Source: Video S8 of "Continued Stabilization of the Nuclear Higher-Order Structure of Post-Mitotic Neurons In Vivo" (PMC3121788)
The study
The authors compare how nuclear DNA is organised in loops anchored to the nuclear matrix in rat cortical neurons of different post-natal ages, with rat hepatocytes for comparison. They use nucleoids: nuclei stripped with detergent and high salt, which removes histones and other chromatin proteins and leaves naked, supercoiled DNA loops attached to the nuclear matrix.

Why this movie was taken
It is one of a set of eight clips testing nucleoids from neurons and hepatocytes at four ages (0, 7, 80 and 540 days). This one shows a hepatocyte nucleoid from a 540-day-old (old) male Wistar rat, exposed on a slide to 80 µg/ml ethidium bromide. Ethidium bromide intercalates into DNA and fluoresces (orange-red here); it also puts mechanical stress on the loops and their anchorage. Single panel, epifluorescence. The methods describe real-time sequences of 30 images at the shortest possible interval; this file has 28 frames. The exact interval is not given and no clock is printed. Scale bar 5 µm (first frame).

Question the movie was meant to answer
How do the DNA and the nuclear matrix of this nucleoid respond to a high concentration of ethidium bromide over time?

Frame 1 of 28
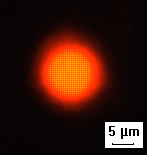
This is a hepatocyte nucleus reduced to its skeleton. The nuclear matrix, a protein and RNA scaffold including the lamina, holds naked DNA loops by their bases. Because each loop is anchored, it behaves as a closed topological domain: removing the histones leaves it negatively supercoiled, and it cannot swivel free unless a strand breaks or an anchor gives way. Ethidium bromide slides between base pairs and untwists the helix. In other nucleoids, rising doses first relax the loops and expand the structure, then wind them the opposite way and condense it again (PMC1977490). In rat hepatocyte nucleoids, ethidium is described as unwinding the loops into a halo and tearing at the matrix as the DNA rotates and expands (PMC2806039). Either way the anchors and the matrix are loaded, so the experiment asks whether this old-animal structure holds or fails.

For now the nucleoid is intact. Ethidium already marks abundant DNA in a round, compact body about 14 µm across, with a nearly smooth, unbroken outline, so the matrix is probably still confining most of it. The dim fringe, slightly wider on one side, may be loops reaching beyond the matrix, though glare from so bright a core would add to it. Very faint wisps lie beyond one flank, probably DNA left on the slide during preparation. A single frame cannot show which way the loops are wound.

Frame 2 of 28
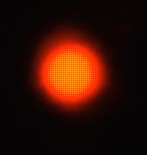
The nucleoid has begun to let DNA out, although its matrix and most anchored loops carry the ethidium load without visibly yielding. The fringe widens on every side over this single interval, by about 0.2–0.4 µm where it was already widest and about 0.1–0.2 µm elsewhere. The core meanwhile dims very slightly instead of brightening, so extra glare from the core does not explain the gain. Either a few more loops now reach past the matrix or DNA already there is binding more dye.

The compact body keeps its diameter and outline, and no strand or fragment leaves it, so nothing has broken on a scale this microscope can resolve; isolated nicks or single lost anchors would go unseen. A fringe that kept widening would point to loops unwinding or slipping free, whereas one that drew inward would fit positive supercoiling; one step cannot decide between them.

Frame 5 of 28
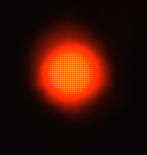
DNA is now spreading outward from the nucleoid, while the matrix-bound core keeps its place and its diameter. The halo has widened step by step all the way round, by about a micrometre on the side where it was already broadest and by a quarter to three quarters of a micrometre elsewhere. Glare does not explain it, because the core dims a little as the halo brightens. A small focus drift could still contribute, since the core's edge is slightly less sharp.

Outward spread is not what closed loops already wound into positive supercoils should do. Ethidium may still be untwisting loops that began negatively supercoiled, which is how such halos are usually explained in rat hepatocyte nucleoids (PMC2806039). Strand breaks are a second route: the light used to image ethidium is known to break DNA (PMC5526987), and a nicked loop can uncoil fully. Yielding anchors are a third. The unevenness suggests loops differ around the circumference, but the diffuse halo cannot tell tethered loops from freed DNA. No rupture shows, so any failure is gradual and partial so far.

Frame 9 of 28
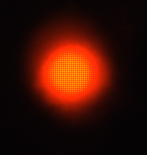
The nucleoid keeps letting DNA out, slowly and without a burst, while most of its DNA stays confined in the core. The halo creeps outward from frame to frame, by roughly another micrometre where it was already widest and less elsewhere, and the brightest zone of the core shrinks a little. Together these fit DNA moving from core to halo. Bleaching could dim the core but would not widen the halo; focus drift remains possible, though the core's far rim stays fairly sharp.

The gradual, smooth advance probably reflects many loops losing torsion one by one, rather than one large tear in the matrix. In other nucleoid work, light-driven nicking in ethidium lets wound-in loops spread while still anchored, so spreading alone does not prove that the matrix is failing. However, the core's edge is now softer and slightly uneven on the side opposite the widest halo, perhaps an early sign of local weakening. No fragments have separated.

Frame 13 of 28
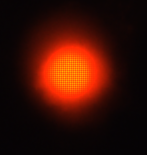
The loops keep spreading, now more evenly around the nucleoid. On the widest side the halo's advance has slowed to about half to just under a micrometre, close to what it gains on the other sides, so the early directional release has become a general one. DNA is probably passing from the compact body into the halo: the brightest zone draws in slightly on every side, and the core dims a little further. Bleaching could share in the dimming but not in the halo's growth.

The core's edge has also lost sharpness around most of its circumference, least on the flank next to the widest halo, so the earlier softening looks more like loop release than a local tear: no gap opens, and no strand or fragment leaves. Much of the DNA remains packed inside, probably because the matrix still holds most anchors. A smooth advance without bursts favours loops opening one by one, although a scaffold loosening gradually would look similar. If the loops are only uncoiling on their anchors, the halo should eventually stop near their full length; continued spreading would point to detachment.

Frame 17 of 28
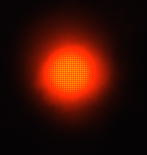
The loops are still spreading, but more slowly, while the matrix keeps its hold on a compact body. The halo's faint outer limit moves out by roughly a quarter to three quarters of a micrometre, most on the already broad side and its flanks. The compact body is not static: its brightest zone shrinks by a further 0.3 µm or so in diameter and its centre dims by a few per cent, continuing the steady trend of earlier intervals. DNA is therefore probably still moving from core to halo, although bleaching would also dim the centre.

The halo keeps fading smoothly outward, with no strands or fragments separating and no gap opening in the core's soft, uneven edge. This continues to favour loops uncoiling gradually while most stay anchored over abrupt matrix rupture. Just outside the core the halo has stopped brightening while its outer part still gains, as expected if loops are extending outward. The smaller advance would fit loops nearing full extension or fewer loops left to open, but this is not yet a plateau, and slow loss of anchors remains possible.

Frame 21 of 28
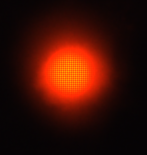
The nucleoid is slowing toward a settled state: the matrix still holds the compact DNA body, and the halo's faint limit gains a quarter to three quarters of a micrometre, small but outward on every side. The core's bright zone continues to shrink and dim slightly, and its uneven edge has not opened into a gap. Fewer loops are therefore probably still opening, which extends the slowing of the previous interval, though release has not stopped.

On its widest side the faint halo now reaches very roughly 10 µm beyond the core, close to the edge of the view, so this is a minimum. A tethered loop can extend at most half its contour length, so such a reach requires about 30 kb from base to tip, or less because intercalated ethidium lengthens the helix. Halo measurements in hepatocytes from senescent rats gave an average of about 31 kb from tip to base (PMC2806039), so this halo needs no detached DNA to explain it. Freed DNA drifting too thinly to see, and glare exaggerating the reach, both remain possible. At this resolution, the scaffold is still withstanding the dye.

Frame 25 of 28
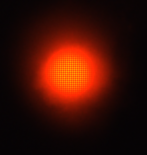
The nucleoid is changing only slowly now: the matrix keeps a compact DNA body, and the halo's faint limit creeps out by roughly 0.1–0.5 µm, with the gain confined to its thin outer part. The body still loses a little, its brightest zone shrinking slightly and its centre dimming by about three per cent. Its edge continues to soften opposite the widest halo and on one flank. A focus change is a weak explanation for that, because the rim beside the widest halo has kept its sharpness. No gap opens and no strand or fragment leaves.

This slowing favours tethered loops approaching the reach their anchors allow, since widespread detachment should keep feeding DNA far outward. The remaining dimming may be bleaching, a trickle of loops still opening, or both. The dense centre probably still holds DNA that is supercoiled or packed within the matrix, and slow loss of individual anchors would go unseen. Under this dye load, then, the old hepatocyte's scaffold has let loops spread without visibly disintegrating.

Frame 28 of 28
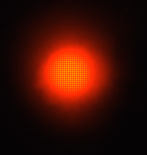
The nucleoid ends close to its state at frame 25: the matrix still holds a compact DNA body, and the halo's faint limit moves out by no more than about a quarter of a micrometre. The body's bright zone is very slightly smaller and dimmer again, so slow release or bleaching continues. No gap, strand or fragment appears.

Across the movie, then, this old hepatocyte's scaffold has kept its rounded form under a heavy ethidium load while DNA spread around it, quickly at first and then ever more slowly. The likeliest reading is that loops unwound on their anchors, driven by the dye, by light-induced nicks or by both, while the dense centre keeps DNA that is still wound or packed. The movie does not show twist, nicks or anchors directly, so some gradual detachment remains possible. Whether this resistance is particular to age or cell type needs the companion nucleoids.

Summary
This hepatocyte nucleoid is naked DNA looped onto a nuclear matrix. Anchored loops cannot rotate freely, so ethidium first unwinds their negative supercoils and, at high enough dose, should wind closed loops the other way. At frame 1 the DNA is a compact body about 14 µm across with a dim fringe. The fringe spreads from the first interval, is wider all the way round by frame 5, and advances most until about frame 13. It then slows but does not quite stop: its faint limit gains about 0.4–1.2 µm more between frames 17 and 28. In all it moves out by about 5 µm on the widest side and 2–4.5 µm elsewhere, ending at least 10 µm beyond the core on the widest side, where it reaches the edge of the view.

The core changes steadily with it. Its brightest zone shrinks by about a fifth in diameter and draws in by roughly a micrometre on all sides, and its centre dims by about a fifth. DNA has therefore probably moved from core to halo, with bleaching sharing in the dimming: an old neuron's nucleoid in a companion clip dims even more with little halo growth. The frame interval is unknown, so I give no rates.

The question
The movie answers partly. The DNA responds by spreading into a halo, fastest in frames 1–13 and slowly by frames 17–28. The matrix shows no visible rupture: the core stays rounded and central, and no fragment or strand leaves. Under the same dose, the newborn hepatocyte nucleoid swells until its core disappears, leaving a few bright remnants, and the 7-day one ends with a small, irregular core and separate bright fragments. This old nucleoid behaves instead like the 80-day one, which keeps a round core inside a wide halo. That agrees with published work in which young hepatocyte matrices tear and adult and senescent ones hold (PMC2806039).

The movie cannot show whether the spread DNA is tethered or detached. The reach fits the loop length reported for senescent hepatocytes, about 31 kb from tip to base (PMC2806039), and the slowing fits loops nearing full length, but freed DNA diffusing outward would slow too. Nor can it separate unwinding by the dye from nicking by the light. The matrix is seen only through its DNA, and one nucleoid per age cannot establish an effect of age or cell type.

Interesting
The softening is lopsided. The bright zone draws in almost equally all round, but the core's rim stays fairly sharp beside the widest halo while it loses about half its steepness on the opposite side and one flank. Simple defocus should blur all sides alike. Anchorage may be weaker there, or the nucleoid may be tilted or touching the slide. Confidence is moderate that the asymmetry is real, low on its cause. Z-stacks with lamin labelling would separate these.

Small lobes on the core's flanks are faintly present from frame 1, become clearer by frame 5, and stay in place through frame 28 while the halo expands past them. They could be firmly anchored DNA clusters or matrix bulges. Confidence is moderate that they persist, low on their identity. Lamin staining plus FISH for repeats or rDNA would help.

A bright centre survives, dimmer, after spreading has slowed. It may hold loops that remain closed, or DNA bound to internal matrix. Confidence is low, because overlapping DNA and glare also brighten the centre. Varying light dose, or adding a nicking enzyme, should open closed loops; light DNase digestion would then reveal matrix-protected DNA.

